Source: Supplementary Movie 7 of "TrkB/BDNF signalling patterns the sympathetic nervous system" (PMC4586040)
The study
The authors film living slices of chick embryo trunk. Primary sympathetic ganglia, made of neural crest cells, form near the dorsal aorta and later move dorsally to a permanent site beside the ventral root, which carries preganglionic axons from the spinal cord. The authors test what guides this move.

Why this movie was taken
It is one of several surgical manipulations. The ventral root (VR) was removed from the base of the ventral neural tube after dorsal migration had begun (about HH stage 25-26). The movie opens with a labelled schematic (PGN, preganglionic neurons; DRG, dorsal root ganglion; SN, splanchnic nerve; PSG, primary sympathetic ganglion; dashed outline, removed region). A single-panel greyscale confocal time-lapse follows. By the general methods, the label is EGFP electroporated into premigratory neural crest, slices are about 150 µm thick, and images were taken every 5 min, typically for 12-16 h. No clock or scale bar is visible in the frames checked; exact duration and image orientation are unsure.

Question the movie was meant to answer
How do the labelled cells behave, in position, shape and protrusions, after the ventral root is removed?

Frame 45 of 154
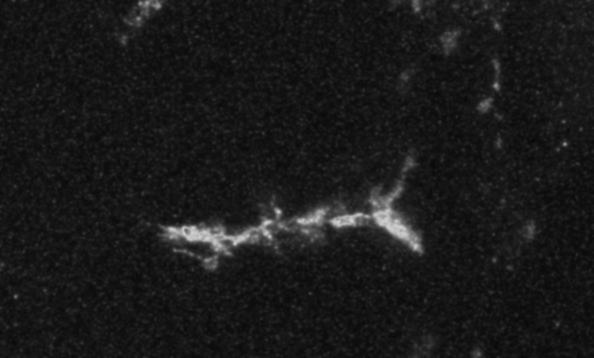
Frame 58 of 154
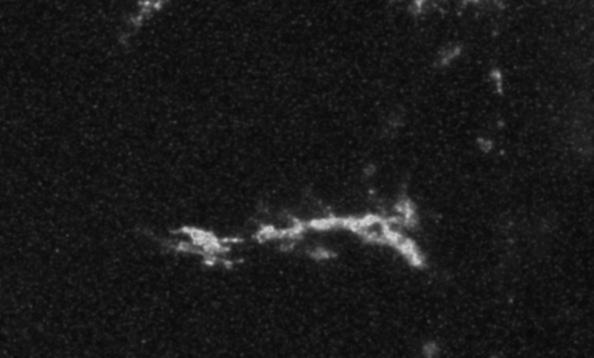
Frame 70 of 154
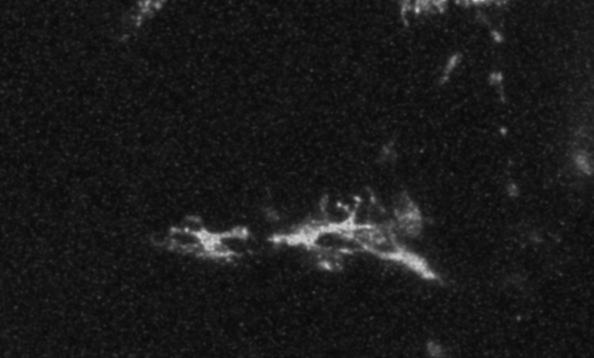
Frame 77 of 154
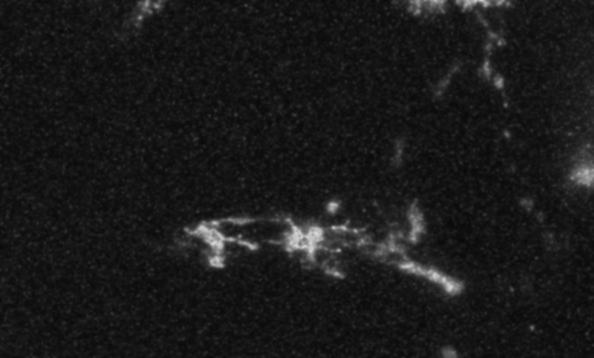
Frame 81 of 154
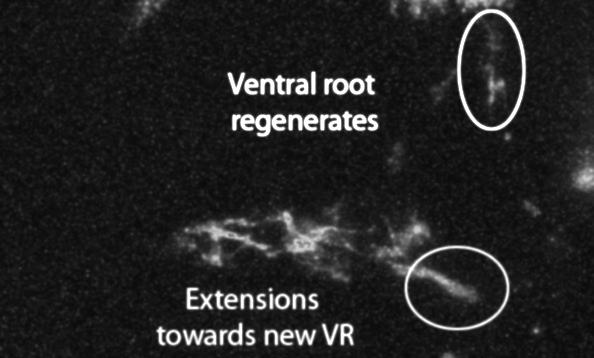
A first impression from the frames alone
A small labelled body travels the route before the root does, including its later outward bend. Seen: a faint small body on the beaded track sits nearly still until about frame 32. It then moves steadily away from the mass (frames 40, 49, 57, 66, 70, 81, 99, 106) and veers outward after about frame 62. Its movement begins long before the root strand is visible (about frame 72), and it stays ahead of the strand's tip. The root later runs down the same stretch and bends outward nearby (frames 101-119). The body moves much farther than the drifting specks beneath the chain. Established: in other nerves, crest-derived glial precursors can travel with or ahead of axons, and glia can guide regrowth. Inference: a crest-derived cell or fragment may pioneer or mark the path, so the root would follow a cell rather than only debris. Both could also follow the same pre-existing channel. The notes mention the body but do not link it to the root's later course.

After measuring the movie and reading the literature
A small cell precedes regrowing nerve axons
In one chick embryo slice whose ventral root had been cut away, one small glowing body crept along the old nerve track hours before new axons appeared and the axons later grew along a roughly similar curved path, but this single case cannot show whether the axons followed it or both used the same route.

The observation holds for one body in one movie; the suggested causal role is untested. Lineage staining, z-resolved tracking and ablation would be needed and cannot be run here. The one replication test available came out against a general rule: in Movie 8, axons regrow with no visible leading body (0 of 1).

When the ventral root is removed from a chick trunk slice, axons grow back within the recording. A faint body, about the size of a small cell, sits beside the remnant strand until about frame 21, detaches by frame 33, and moves steadily away from the neural tube. A kymograph shows one continuous line. The regrowing strand becomes traceable only around frames 72-74, when the body is about 150 pixels ahead.

The tissue itself drifts, so I used beads of the old track as landmarks. Between frames 33 and 80 the body moves about 132 pixels and bead 2 about 33; the net difference is about 100 pixels. Its shape changes and is sometimes ring-like, and its speed is roughly 25 micrometres per hour if frames are 5 minutes apart, with a scale estimated from Fig. 3f. A crawling cell is the best reading. A crest-derived glial precursor is likeliest; a phagocyte is possible, and one of the two beads it passed faded as it arrived.

The path match is approximate. After bead correction the body's path lies a median 3 to 9 pixels from the later root, with deviations up to 17.5; uncorrected, 9 to 13. Both turn outward at similar height, and the body predicts the final root better than a straight chord (7.5 versus 12.0 pixels), but only slightly better at frame 104 (9.0 versus 12.4).

This does not make the cell a guide. Old-root beads already mark the upper route, and the strand engages one directly. The tip is never seen to touch the body; the gap shrinks to 26 pixels and then widens, while the tip turns toward a different bright cell. No bead marks the lower bend, so a shared channel there is also inference.

The passages read in the source paper, and Fig. 3d-f, show the regenerated root and the ganglion's protrusions but not this body. Schwann cells ahead of regrowing axons are described in cut mouse nerve, and fish motor axons regrow beside Schwann cells. What remains new is one live embryonic example with an unidentified cell.

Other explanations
1) Pioneer or path marker (about 0.08). For: precedes the root; its bend predicts the final root better than a chord or the bead line. Against: 0 of 1 other regrowth; no tip-body contact, gap 154 to 26 px then widening; tip turns toward a different bright cell at f101-114; one event; no perturbation.
2) Phagocyte carrying EGFP debris (about 0.2). For: starts on a beaded, fragmenting strand, lumpy content, lingers near it; bead 3 is weak by f60 (4.5 SD) and not seen at f62 just as the body reaches it, although a faint speck at its expected place returns at f72-74. Against: bead 2 survives being passed, to at least f92-93.
3) Passive fragment in flow, perhaps at another depth (about 0.08). For: beads also drift the same general way, depth unknown. Against: it moves over three times as far as bead 2 in f33-80.
4) Successive bodies or tracking error (<0.05): consecutive frames argue against.
5) Body and root both head for the bright structure at the right edge, visible from about f62: a form of shared route that cannot be separated here.

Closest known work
Nearest paper opened: PMC6914761 (passages). Cut mouse sciatic nerve: axons first lead, then from day 5 some Schwann cells go ahead, and single axons appear to follow Schwann-cell chains. Same: cells ahead of regrowing axons. Differs: adult mouse, fixed tissue, identified glia, many cells over days. What is left as new: one live, unidentified cell-like body ahead of regrowing axons in an embryonic chick slice.
PMC10464982 (opened in passages): zebrafish regenerating motor axons grow next to Schwann cells; its reference list gives Rosenberg 2014 (PMC4212066, Schwann cells direct regenerating motor axons towards their original path) and Rosenberg 2012 (PMC3324096, nerve-macrophage interactions). Neither could be opened: title-level leads only.
PMC11329663 (opened, only methods/reference passages returned; abstract): motor-nerve Schwann precursors contribute sympathetic neurons in mouse; different question.
PMC4553238 (abstract only): macrophage-induced vessels guide Schwann cells and axons across a nerve bridge. PMC9304555 (abstract only): chick axons follow soft pathways, relevant to the shared-route reading.
The search covered only the open collection.

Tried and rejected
Bulk in-plane drift as the whole cause: rejected with beads as landmarks. Body switching: rejected. Automatic root tracing failed in many frames, so tips are hand-read and the root line is a minimum-cost path between chosen end points. Raw path overlap is only moderate (9-13 px) and depends on an approximate correction to improve (2.7-8.8 px). The claim in my first draft that both passed beads survive was wrong: bead 2 does, bead 3 fades as the body passes and only a faint speck returns. Tracking of the left and ventral comparison specks lost its targets and was not used; a hand-read left body moves slowly, (441,40) f40 to (438,96) f106.

